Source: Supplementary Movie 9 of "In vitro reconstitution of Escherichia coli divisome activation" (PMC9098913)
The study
The authors rebuild part of the E. coli cell division machinery from purified proteins on glass-supported lipid bilayers, without cells. FtsA anchors FtsZ filaments to the membrane and binds the division protein FtsN. They compare wild-type FtsA with R286W, a known hyperactive mutant.

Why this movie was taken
To follow individual FtsN cytoplasmic peptides (FtsNcyto-His6), attached by a His-tag to a bilayer with 0.25% Tris-NTA lipids, in the presence of FtsA and FtsZ. Left: 0.2 µM FtsA WT; right: 0.2 µM FtsA R286W; both with 1.25 µM FtsZ. Bright spots are Cy5-labelled peptides (50 pM among 1 µM unlabelled); FtsA and FtsZ are not visible here. TIRF microscopy. Magenta circles appear to mark detected spots; the red line is a tracked path. Only one trajectory per panel, lasting the whole movie, is drawn. Stated acquisition rate 51 ms; printed clock 00:00 to 00:25 min (read as 25 s). Scale bars 2 µm.

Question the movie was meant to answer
How does a single FtsN peptide move on the membrane over time when FtsA and FtsZ are present, with either version of FtsA?

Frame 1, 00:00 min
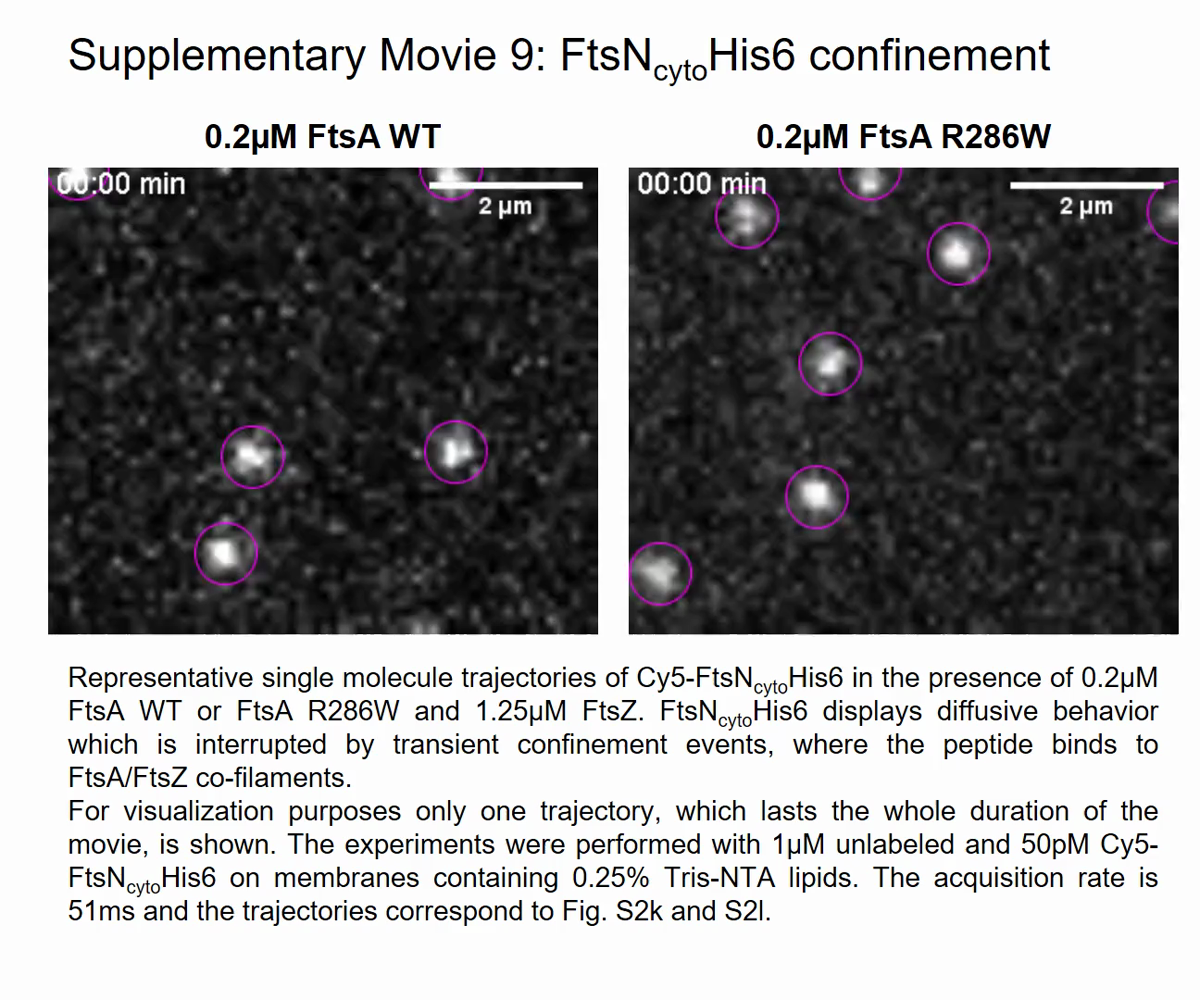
FtsN is a late-arriving division protein whose short cytoplasmic tail binds FtsA, linking it to the FtsZ filaments beneath the membrane. In cells, FtsN spans the inner membrane and helps switch on septal cell-wall synthesis. Here only the tail is present, and its His-tag, held by Tris-NTA lipids, stands in for the transmembrane anchor, leaving it free to slide in the fluid bilayer. FtsZ filaments, which treadmill when supplied with GTP, are tethered to the same surface by FtsA but are unseen. R286W is thought to self-associate less than wild-type FtsA and, in other work, to bypass some division defects. The experiment asks whether a peptide diffuses freely, rides along with filaments, or is captured and released by FtsA.

At this moment, sparse peptides sit on both membranes, about five with wild-type FtsA and seven with R286W, counting those at the edges. Only about one peptide in 20,000 is labelled, so the bilayer probably carries many more, and each compact, well-separated spot is plausibly a single molecule. The small difference in number says nothing about affinity. No path has yet been drawn, and one snapshot cannot distinguish a free peptide from an FtsA-bound one; only its mobility over the coming frames can.

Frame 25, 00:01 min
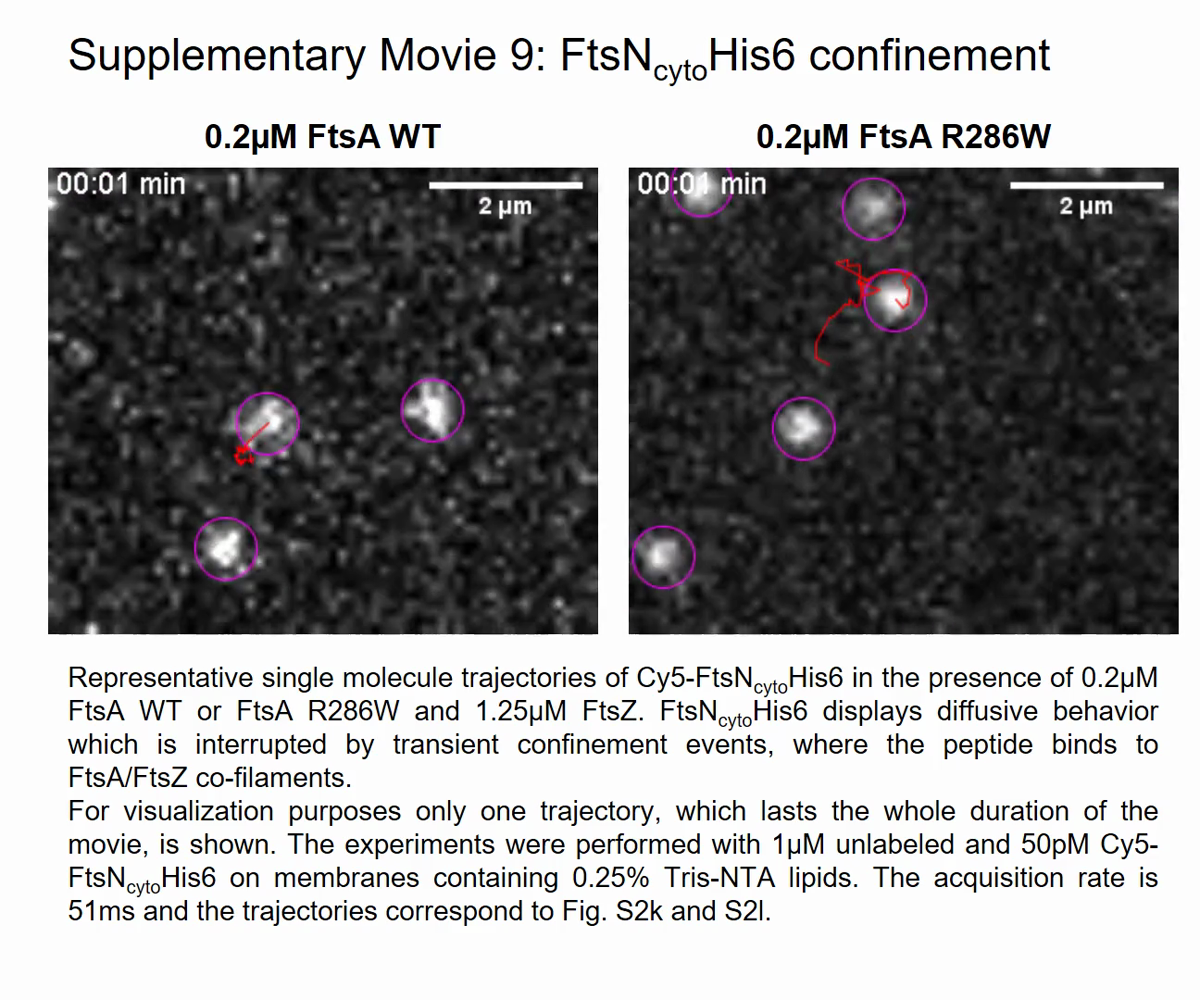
The peptides now separate into mobile and held states, as expected if FtsN's tail alternates between sliding with its lipid anchor and being caught by FtsA on filaments. With wild-type FtsA, the tracked peptide stays within about 0.3 to 0.4 µm for nearly two seconds by the clock, then jumps half a micrometre in the last frame. That pause and sudden departure look like capture followed by release, since treadmilling transport would be much slower. Its lower neighbour hardly moves, while another peptide wanders, so membrane drift cannot explain the difference.

With R286W, the tracked peptide first travels about 0.8 µm in roughly a third of a second, fast enough for diffusion in a fluid bilayer. It then doubles back repeatedly within a small area before straying out of it, which may reflect brief binding or filaments obstructing its path. Chance turns or membrane defects could also confine a peptide, and one trajectory per condition cannot show which FtsA holds FtsN longer.

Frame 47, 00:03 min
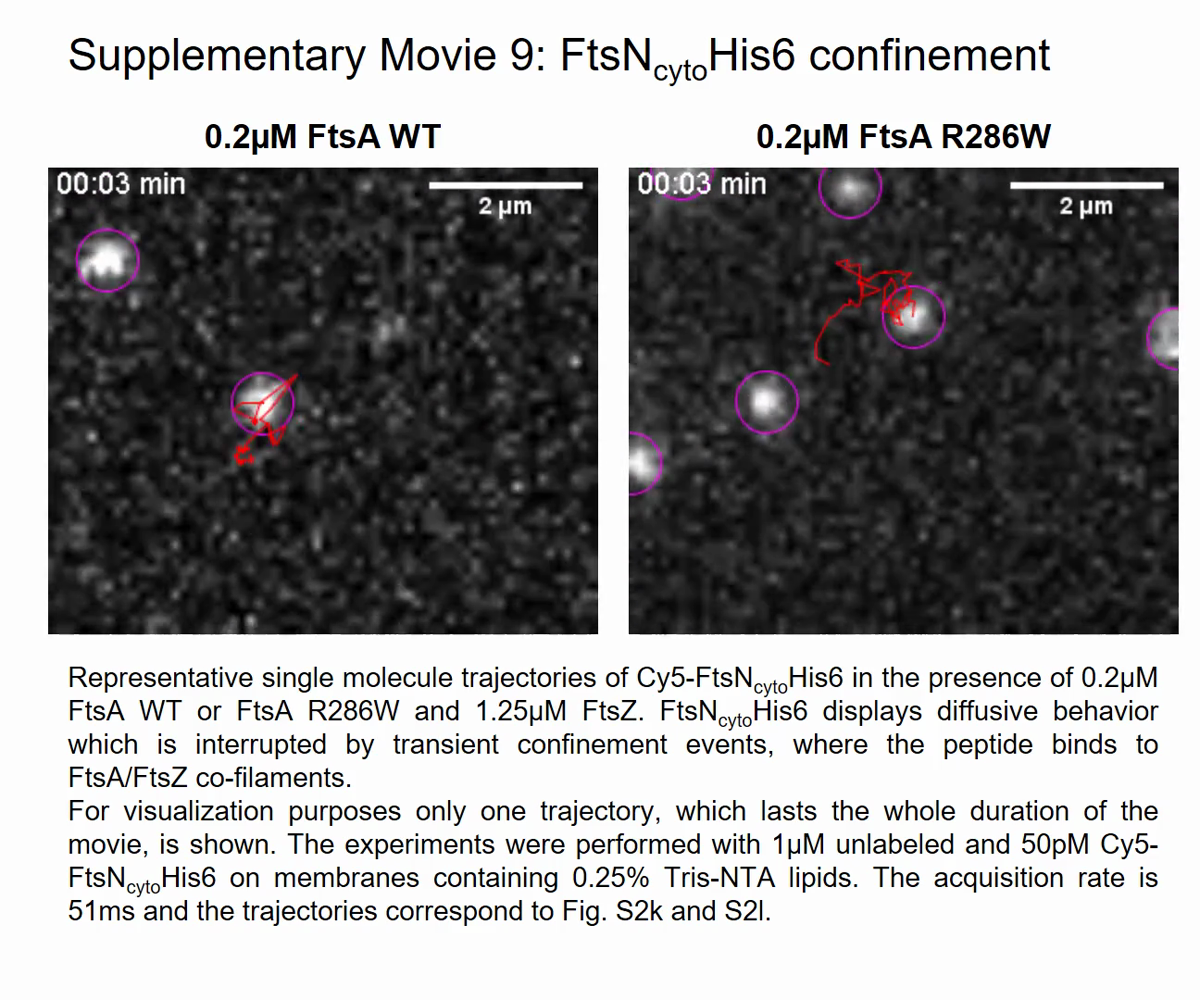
FtsN's tail seems to be recaptured soon after release, and wild-type FtsA now gives a very tight hold. The tracked peptide's drawn path darts out to about 1.3 µm from its first holding place and back in about a tenth of a second, then the peptide settles roughly 0.5 µm from that place. There it stays within less than 0.1 µm for about 1.2 s by the clock, far too still for a freely sliding peptide, before moving off by about 0.3 µm in each of the last two frames. A quickly reversible bond to FtsA on a nearby filament would produce this, though a membrane defect could also trap it. Holding still fits treadmilling, in which subunits inside the filament do not travel.

With R286W, the tracked peptide's earlier straying was no lasting escape: it has since folded its path into a second patch, about half a micrometre across, next to the first. That is much looser than the wild-type hold, and could be several brief captures or simply slow diffusion.

Two wild-type neighbours, one nearly motionless until then, vanish within the same fraction of a second, by dye bleaching or detachment from the membrane. Neither measures FtsA binding time.

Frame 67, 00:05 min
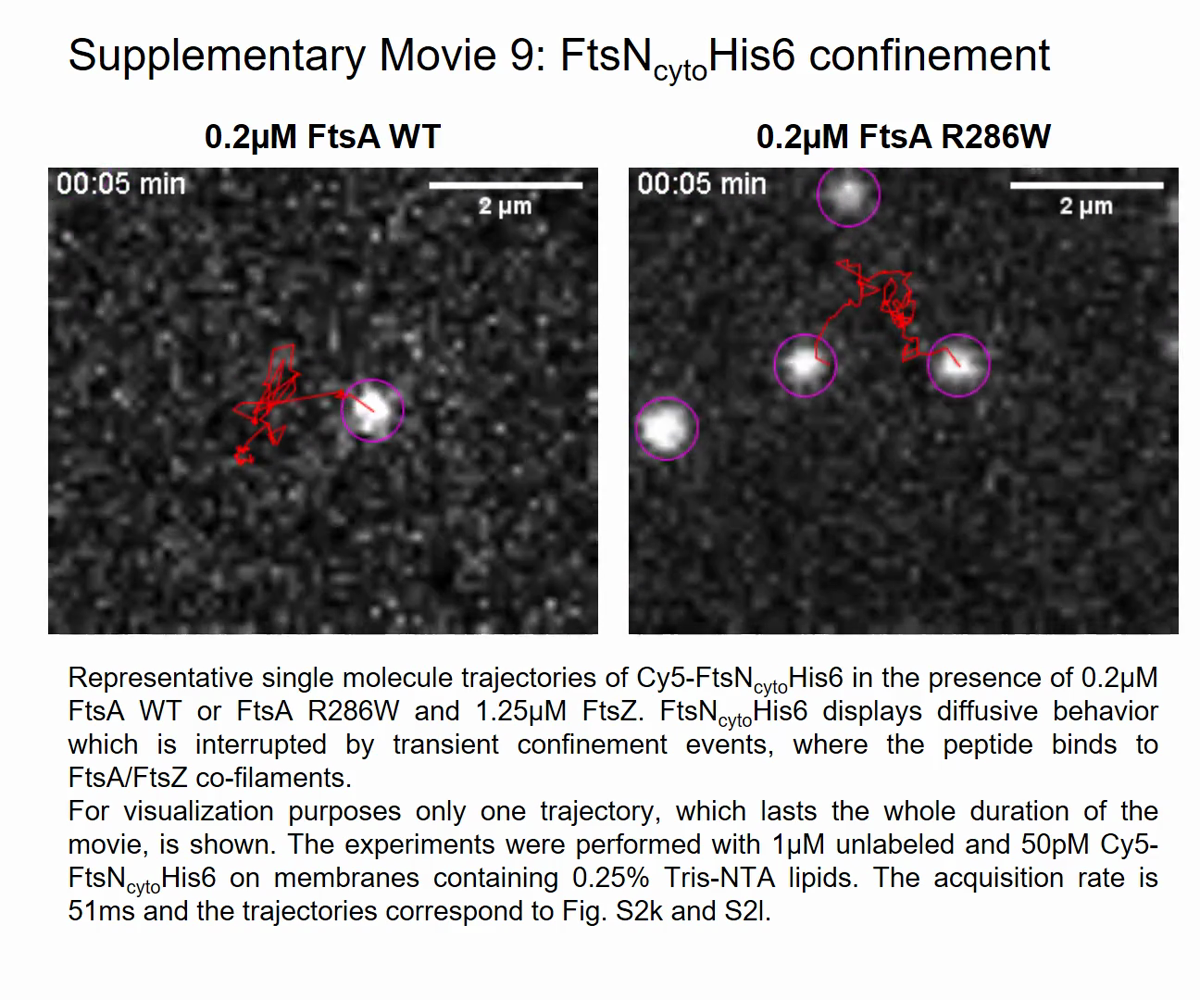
FtsN's tail keeps cycling between holding and release, and the wild-type peptide gives another clear example. Having left its second resting place, it shuttles back and forth over nearly 1 µm, perhaps rebinding along a filament bundle. It then crosses roughly 1.2 µm to new membrane, its spot smeared by motion during the exposure. At the new site it sharpens and stays within about 0.1 µm for some two thirds of a second by the clock, then slips away by about half a micrometre. Such a short stay fits a weak FtsA bond that lets FtsN sample many filaments, although a membrane defect could also trap it.

With R286W, the tracked peptide keeps retracing its second patch, creeps to one end, pauses there briefly and then breaks out by about 0.7 µm. Both peptides therefore slow and move on, but the R286W pauses stay looser, and one track each cannot say which FtsA holds more tightly. A wild-type neighbour meanwhile wanders to the field's edge and is no longer visible, so this is no evidence of unbinding.

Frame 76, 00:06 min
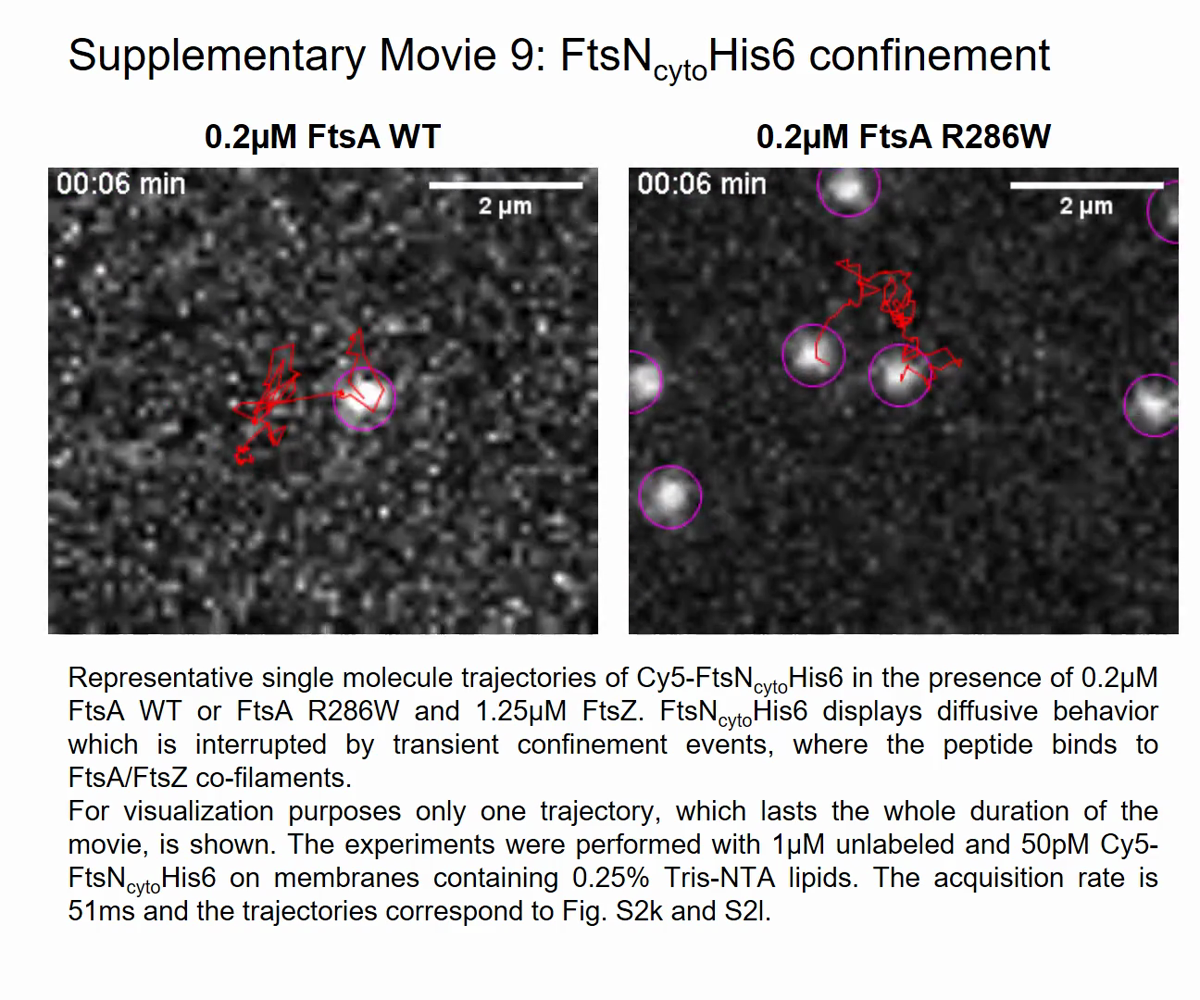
The unseen filament network probably keeps offering FtsN's tail places to be held, so a peptide can leave and soon return. With wild-type FtsA, the tracked peptide moves about 0.8 µm, lingers within roughly 0.2 µm for several frames, then runs most of the way back to within about 0.3 µm of the site it had just left. Its quick runs fit diffusion, and the brief stay fits weak capture by FtsA, though a two-dimensional random walk also revisits old ground.

With R286W, the tracked peptide's breakout also reverses, ending near the lower end of its second patch. A neighbour stays within about 0.4 µm near where that track began, while others enter from the edges, so held and mobile peptides coexist here too.

One unusually bright R286W spot gives way to two dimmer ones, perhaps two overlapping peptides diffusing apart; a new arrival could look the same. Not every spot, then, need be a single molecule.

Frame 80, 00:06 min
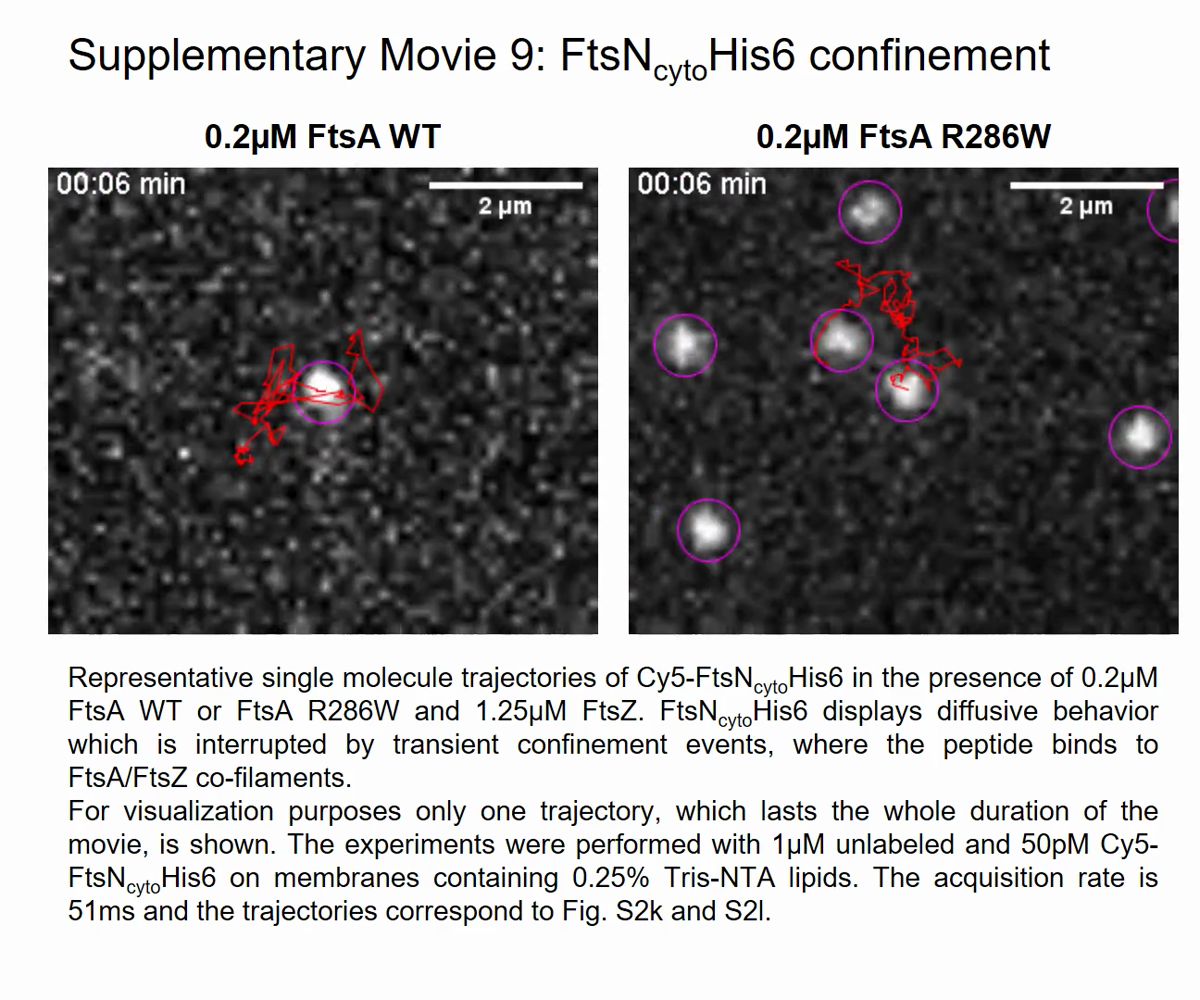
The wild-type FtsA peptide is mostly in its free, diffusing state here, sliding on its lipid anchor between possible captures. It covers about 0.9 µm between successive frames, back into the patch it shuttled through earlier, then returns roughly 0.4 µm and slows to a 0.1 µm step. By the clock, these four moves average to a diffusion coefficient of about 0.8 µm² per second, and one long jump dominates that figure. This is slower than the 2 to 4 µm² per second reported for a His-tagged GFP on NTA lipids in free-standing vesicles (PMC4625048), as expected if the glass support, the multivalent Tris-NTA grip or unresolved brief binding slows it. It is still far faster than FtsZ treadmilling, tens of nanometres per second in other reconstitutions (PMC7320174). One short final step may be the start of a capture, but it could equally be chance. Revisiting the old patch suggests binding sites there, without proving them.

With R286W, the tracked peptide stays within about 0.25 µm near the lower end of its second patch, consistent with a brief FtsA-bound phase or a few small random steps. The neighbour that had been confined near the track's origin makes small steps, then jumps about 0.5 µm, so it was not permanently stuck. Others drift 0.4 to 0.7 µm in differing directions, which again rules out stage drift.

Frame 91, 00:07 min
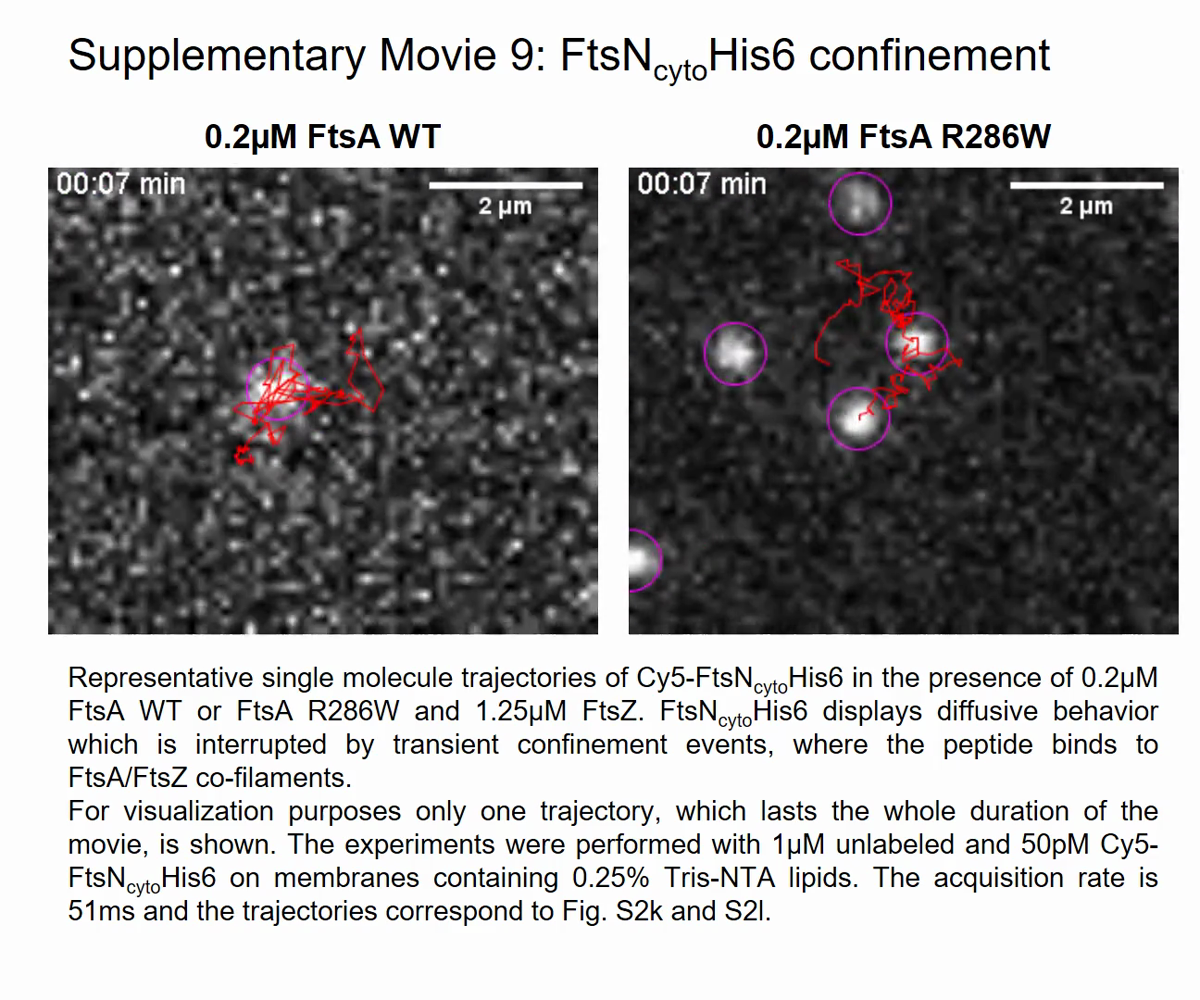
Wild-type FtsA probably caught the tracked FtsN peptide briefly here, but only after it had moved again. The short step that closed the last interval is followed by two more small ones and then a half-micrometre jump, so that slowing did not last. The peptide next sits within about 0.1 µm for roughly 0.4 s by the clock, drifts off, and hops about 0.6 µm back into its old patch. Several such tiny steps in a row would be rare at its earlier pace, so brief binding to an FtsA–FtsZ filament, then release, fits better.

With R286W, the tracked peptide leaves the lower end of its second patch and works outward about 0.7 µm in modest steps, onto membrane it had not visited. The neighbour once confined near the track's origin crosses about 0.8 µm into that second patch and then stays within about 0.3 µm. Two peptides lingering in one place at different times could mean a shared filament bundle or a bilayer defect, but with peptides this slow it could also be chance. Other peptides keep moving, one to the field's edge.

